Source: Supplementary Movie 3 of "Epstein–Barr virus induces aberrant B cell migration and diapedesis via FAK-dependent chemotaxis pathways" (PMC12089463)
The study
The authors compare human B cells that are uninfected, stimulated in culture with CD40L and IL-4 (with or without the chemokine CXCL12), or infected with EBV. They embed the cells in a three-dimensional collagen matrix, film them by time lapse, and track individual cells to measure the percentage of motile cells, their velocity and the directionality of their paths.

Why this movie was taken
It shows one of the conditions in this comparison, primary resting B cells (CD19+, isolated from peripheral blood), neither infected nor stimulated. Cells were seeded in bovine collagen I (1.5 mg/ml), at 3 x 10^5 cells/ml, in a chemotaxis slide at 37 °C. Images were taken on a confocal microscope every minute over 15 min; the file has 15 frames. It is a single greyscale panel; no fluorescent marker is mentioned for this movie, and the image looks like transmitted light. No scale bar or clock is printed.

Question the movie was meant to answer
What, if any, movement do primary resting B cells show in a collagen matrix over about 15 min?

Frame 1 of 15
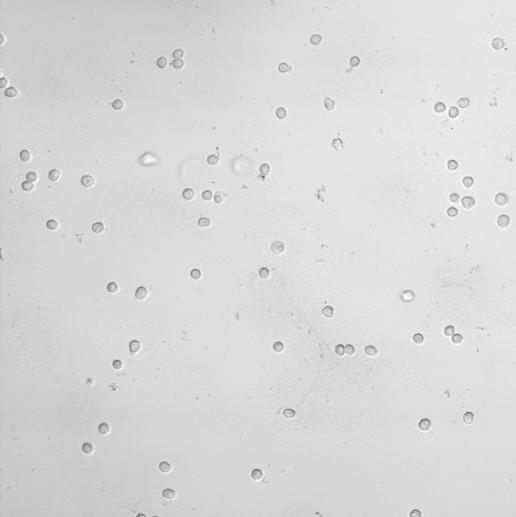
Primary resting human B cells sit in a collagen I mesh that stands in for interstitial tissue. Known from other work, a quiescent B cell is small, its nucleus fills most of the cell, and a cortex of actin tethered to the membrane by ERM proteins keeps it round. To crawl, a lymphocyte must break that symmetry: Rac-driven actin polymerisation pushes out a front, and Rho-driven myosin contraction gathers a rear uropod. In 3D matrix this amoeboid movement can squeeze between fibres with little integrin adhesion. Chemokines such as CXCL12, acting through CXCR4, commonly trigger it. These cells have received no added CXCL12, CD40L, IL-4 or virus, so the movie tests their baseline motility, against which stimulated and EBV-infected cells are compared.

At the start the population looks largely unpolarised: most cells are compact and round, scattered singly or in twos and threes, without the large clusters that activated B cells often form. A few are oval or slightly tapered, and one or two carry a small knob or stalk, which could be an early protrusion, a uropod, a bleb or attached debris. Blurred bodies probably lie at other depths in the gel. Shape alone cannot establish immobility; the next frames must show whether the tapered cells travel.

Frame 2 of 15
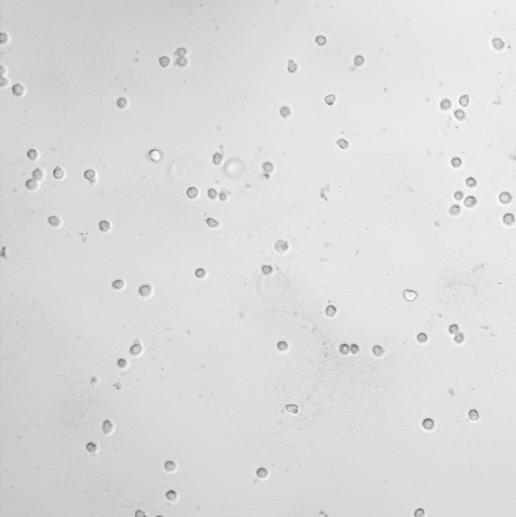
A minority of these unstimulated B cells are already breaking their symmetry, while most stay round. Cells and debris shift together by about a third of a cell diameter, so that common movement is drift of the gel or stage, not crawling. Against it, a few cells reshape and shift by up to about half a cell diameter. In the left-hand group, one formerly round cell moves its body away from a small knob that now lies behind it, as if a rear uropod or a constriction between fibres were forming. Lower down, a cell with a taper below shifts toward that side and now carries a knob above. Two others go from oval to tapered.

Such change within a minute suggests actin protrusion and myosin contraction reshaping the cortex, probably at a low basal level without added chemokine. One interval cannot separate sustained migration from shape wobbling in place, and a slight focus change also alters some outlines. The doublets and triplets largely hold together.

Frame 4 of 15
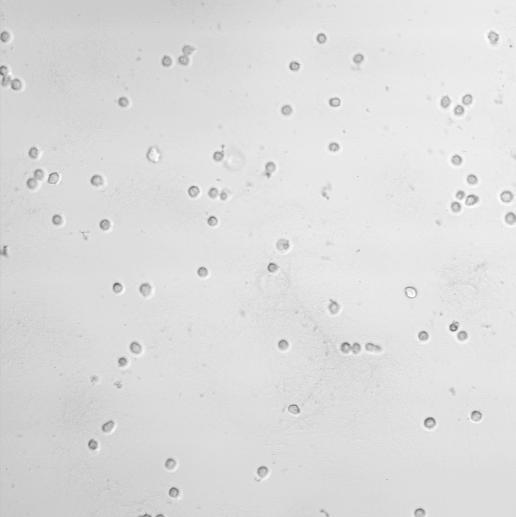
A minority of these resting B cells now take real steps through the collagen, but in bursts rather than steady crawls. The clearest, the knobbed cell of the left-hand group, shifts most of a cell diameter toward its knob within one minute, then rounds up and stays there. That weakens my reading of the knob as a uropod: it was more likely a front, unless the cell reversed. Its neighbour and one upper-central cell also jump and then nearly stop. By contrast, one tapered upper cell moves down and comes back, and an oval cell rounds up in place.

Beside a lower-right pair, a cell grows a tail, then moves its body away from it as two lobes joined by a waist, probably squeezing through a pore with its rear contracting.

Such starts and stops suggest actin polarity that forms and collapses without a sustaining cue. Most cells only follow the slight common drift.

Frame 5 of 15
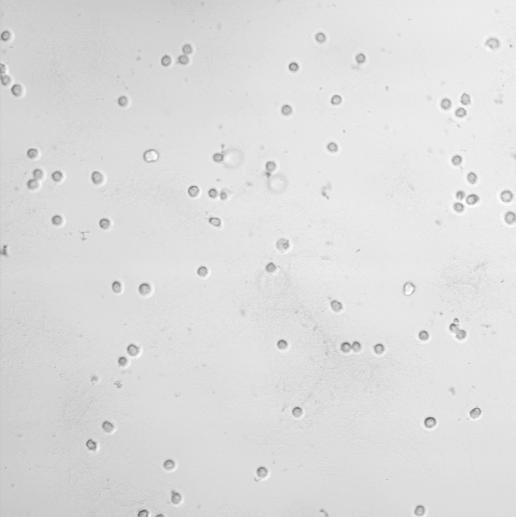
The cell beside the lower-right pair undoes its step. The lobe that had advanced about a diameter toward the pair is drawn back through the waist, and the cell rounds up at the outer lobe, close to where its body lay before the step. So this was an excursion and a return, not a completed passage through a pore. The outer lobe probably stayed anchored or wedged in the collagen while actomyosin tension in the cortex pulled the body and its bulky nucleus back, though a front that switched sides would look similar; neither the fibres nor myosin can be seen here.

Another cell near the bottom now begins a similar sequence, its body shifting about half a diameter while a knob remains where the body was. Here the knob trails, so knobs in this population can mark a rear as well as a front. Above the pair, the tailed cell shortens its tail with only a small advance, while a central round cell elongates.

Other cells round up after being oval or angular. Polarity therefore still seems to form and collapse within a minute or two, and most cells remain round and nearly in place.

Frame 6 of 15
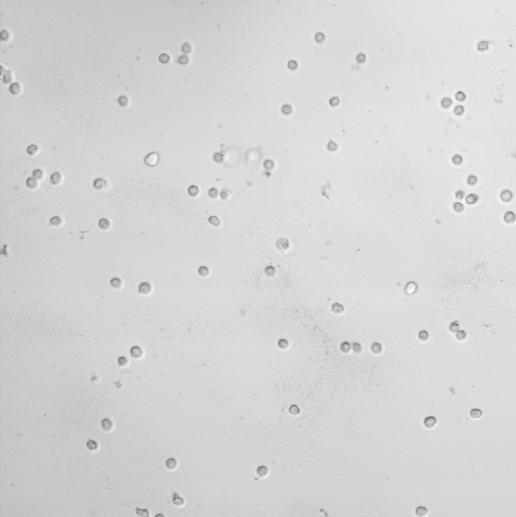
The resting B cells keep taking isolated steps, and because the debris is almost still in this interval, those shifts are real movement. Among the cells in focus, the largest step is by the upper-right cell, which travels about a cell diameter and turns from broad and blurred to compact and angular, so it probably also changed depth in the gel. A left-hand cell shifts about half a diameter and shows a pale lobe on one side, perhaps cytoplasm displaced from the nucleus. In the upper-right trio, one cell moves over half a diameter closer to its two neighbours, which hardly move; contact or chance could explain this. A faint ring, probably a cell at another depth, appears roughly three diameters from where one stood a minute earlier, but whether it is the same cell is uncertain.

The bottom cell's body edges farther from its trailing knob, which has not been retracted, so rear release seems to lag behind forward movement. Elsewhere polarity collapses: the elongated central cell becomes rounder, and the cell beside the lower-right pair stays round where it came to rest. A round upper cell becomes pointed without travelling, showing that shape change alone does not produce migration.

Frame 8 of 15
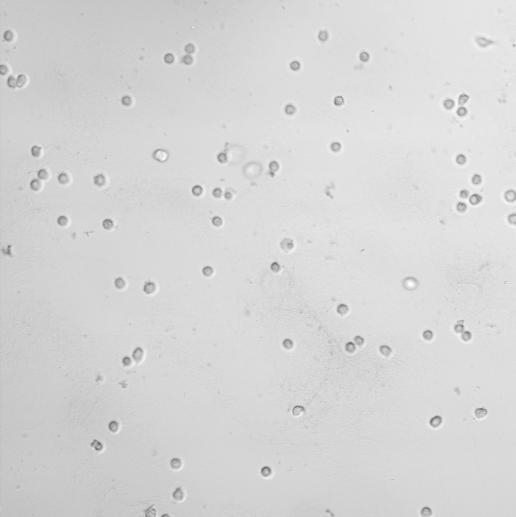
Several of these resting B cells now undo their own steps, which helps explain why so much shape change produces so little travel. In the left-hand group, one cell lunges most of a diameter, leaving a knob behind, then within a minute returns to the knob and rounds up. The bottom cell also moves back to the site of its knob instead of dragging it forward. This corrects my reading of slow rear release: the knob was probably an anchored or wedged part, to which cortical myosin tension pulled the body back, though a reversed front would look similar.

The cell beside the lower-right pair makes a second excursion: it becomes two-lobed, with its main lobe most of a diameter to one side, then draws that lobe back and rounds off less than half a diameter from where it began. In that pair, one cell shifts over half a diameter around its partner. The upper-right cell is the exception: it stretches into a teardrop and its body moves about another half diameter away from its tail, which leaves it about two diameters from its starting place. Two out-of-focus bodies, probably cells at other depths, also shift: a faint ring near the upper centre by more than a diameter over the two minutes, and a bright-centred one right of centre by most of a diameter in the second. Most other cells follow the drift.

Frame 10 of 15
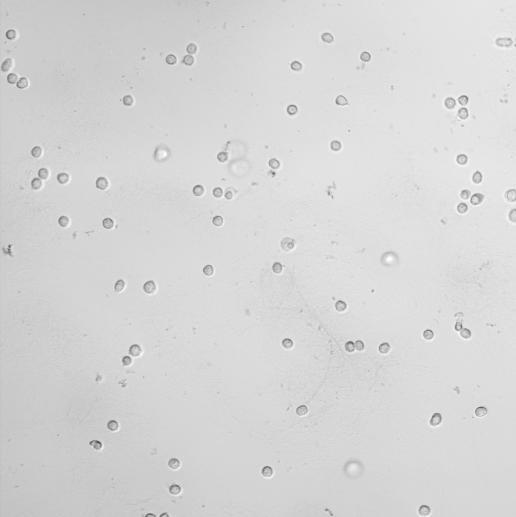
The upper-right B cell now makes the largest reversal among the cells in focus. Having travelled about two diameters with a tail trailing behind, it turns back toward that tail and covers nearly two diameters in two minutes, shortening into a compact body and then elongating along its path, until it lies close to where it began. A resting cell can therefore sustain movement for minutes, yet end with almost nothing gained. The tail may have stayed anchored in the collagen so that cortical contraction hauled the body back to it, or it may have become a new actin-driven front; no labelled protein separates these.

Several blurred bodies, probably cells at other depths, move as far or farther. The bright-centred one right of centre travels nearly three diameters, mostly in the first minute, the faint ring moves about another diameter, mostly in the second, and another body appears near the bottom. Passive displacement in a loose gel could also explain these movements.

Elsewhere, a cell of the far-right doublet extends a pale lobe through a narrow waist away from its partner, perhaps starting a squeeze. One upper-central cell becomes pointed, while the bottom cell and a lower-left neighbour round up. Most cells still stay nearly in place.

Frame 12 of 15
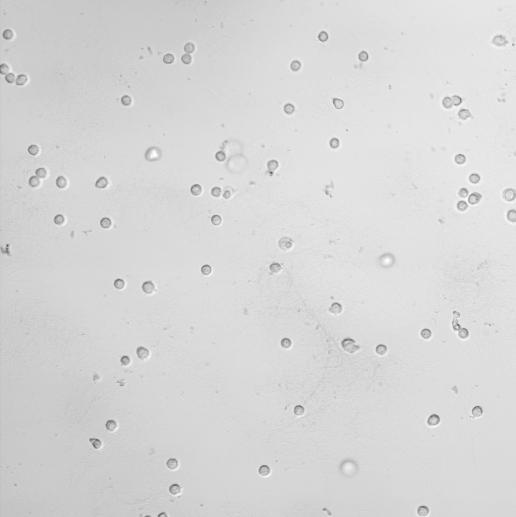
These resting B cells break symmetry repeatedly but rarely hold a direction. The upper-right cell repeats its excursion: it shifts more than a diameter over ground it has already covered, then comes most of the way back within the next minute. A left-hand cell and a central cell each elongate, step aside, and return rounder, probably as cortical tension restores symmetry or the front flips.

Contacts between cells also rearrange. One cell of the lower-left doublet pulls off by most of a diameter, in roughly equal steps over the two minutes. In the upper-right trio, one cell closes on its neighbour while another becomes pointed and edges away. The lower-right pair overlaps into a single notched outline, perhaps one cell climbing over the other; fusion cannot be inferred.

A blurred body turns teardrop-shaped as it moves, favouring active crawling over passive displacement. The supposed squeezing lobe in the far-right doublet now looks like a knotted, granular strand, so it was probably debris or a damaged cell. Most cells remain round and only drift.

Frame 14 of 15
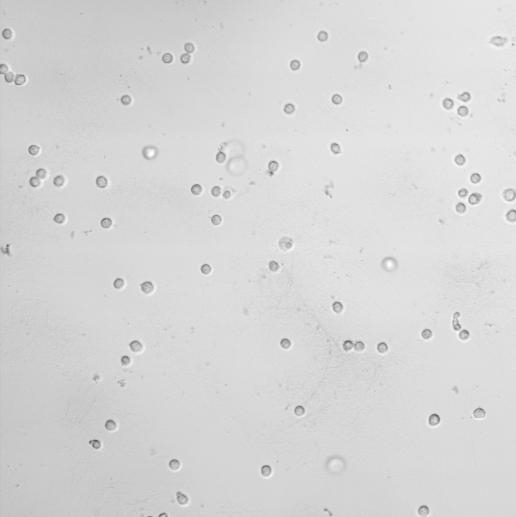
Some of these resting B cells complete a full crawling cycle, though others still undo it within a minute. The lower-left cell that left its partner first draws out a tip, then shifts its body nearly a diameter toward the tip and rounds up, consistent with actin-driven protrusion followed by contraction. It swings around the former partner rather than going farther away. A cell near the bottom moves about a diameter, mostly in the second minute, with a taper trailing behind, probably a contracting rear.

By contrast, a lower-central cell and a left-hand cell step out over half a diameter, then come most of the way back.

The lower-right pair separates into two round, touching cells, which excludes fusion and fits transient overlap or climbing. In the upper-right trio, one cell turns irregular, then detaches as a teardrop, while the formerly pointed one rounds up, so these contacts are weak and reversible. Most other cells stay round and nearly in place.

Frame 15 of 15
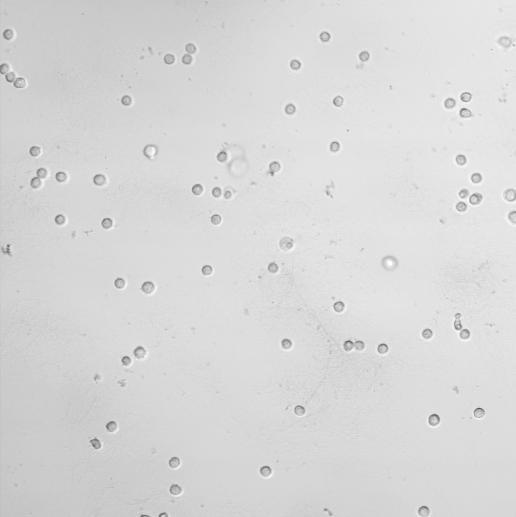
The resting B cells end as they began: mostly round and in place, with a minority taking short steps that start without any added cue. The largest step is by the tapered cell near the bottom, which moves about a diameter back in the direction of its taper and rounds up. The taper I called a contracting rear was therefore more likely an anchored attachment or a new front after reversal.

In the lower left, the larger cell swings roughly half a diameter back around its smaller neighbour, coming only slightly closer, while a knobbed cell below becomes angular without travelling. In the upper-right trio, the teardrop cell rounds up as another begins to taper. The upper-right cell, spindle-shaped a minute ago, moves about half a diameter and rounds up near its starting place, whereas the blurred body near the bottom disappears, probably leaving the focal depth.

Overall, these cells can protrude and contract, but probably lack a sustained signal to stabilise one front. Once drift is allowed for, about nine in ten of the in-focus cells lie within half a diameter of where they began.

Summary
A resting B cell crawls by breaking the symmetry of its round cortex, pushing out an actin-driven front and contracting the rear with myosin. That mechanism is known from other leukocytes [PMC7073024]; only shape and position are visible here. Uncued, most cells stayed round and followed a common drift, which was strong in the first two minutes and again from 6 to 8 min, then partly reversed.

A minority reshaped within a minute of the start. At 3 min one cell near the lower-right pair stretched into two lobes, but by 4 min it had drawn back to where it began, and it did the same again at 6–7 min. The upper-right cell travelled about two diameters by 7 min with a tail behind it, returned close to its start by 9 min, went out more than a diameter at 10 min, came mostly back by 11 min and ended less than half a diameter from its start. Contacts loosened and re-formed: the lower-right pair overlapped at 10–11 min and was two cells again by 13 min. At 14 min the population again looked mostly round. Probably nothing stabilised one front.

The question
Primary resting B cells show little net movement over about 14 min. With drift removed, about nine in ten of 50 in-focus cells ended within half a diameter of their start, and about two-thirds never strayed farther than that (compare frames 1 and 15). A minority made short steps, and most of these came back (frames 3–5; frames 8, 10 and 12). The largest lasting displacement by a cell in focus was little over a diameter, by an upper-central cell in the first 3 min. A bright-centred, out-of-focus body right of centre shifted over three diameters, mostly between frames 8 and 9. The movie answers the question as weak, intermittent, reversible motion, but has no scale bar for absolute speeds. In the companion movies, stimulated and EBV-infected cells look more elongated or lobed. One-minute steps above about half a diameter made up roughly 9% here, 22% with CD40L/IL-4, 36% with CXCL12 added and 47% with EBV. These are rough figures, because moving cells often leave focus or are hard to match between frames, and each condition has one movie.

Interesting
First, most cells that strayed returned to where the step began, often to a knob or tail left there. An adhesion or trapped part of the cell may pull them back, or the front may flip. I am fairly sure of the returns, unsure of the cause. LifeAct imaging every few seconds with visible collagen, plus myosin or integrin inhibition, would separate these.

Second, one cell of the far-right doublet, compact in frame 1, became dark and granular (frame 4), then a knotted strand (frames 12 and 15). It may be dying, since resting B cells probably survive poorly in culture without support, or be a squeezed cell or attached debris. Confidence is low to moderate; annexin V and a viability dye would test it.

Third, blurred bodies travelled farther than most sharp cells. Motility may vary with depth or collagen density, or loose bodies may move passively. Confidence is low; z-stacks with a B-cell label and inert beads would tell.

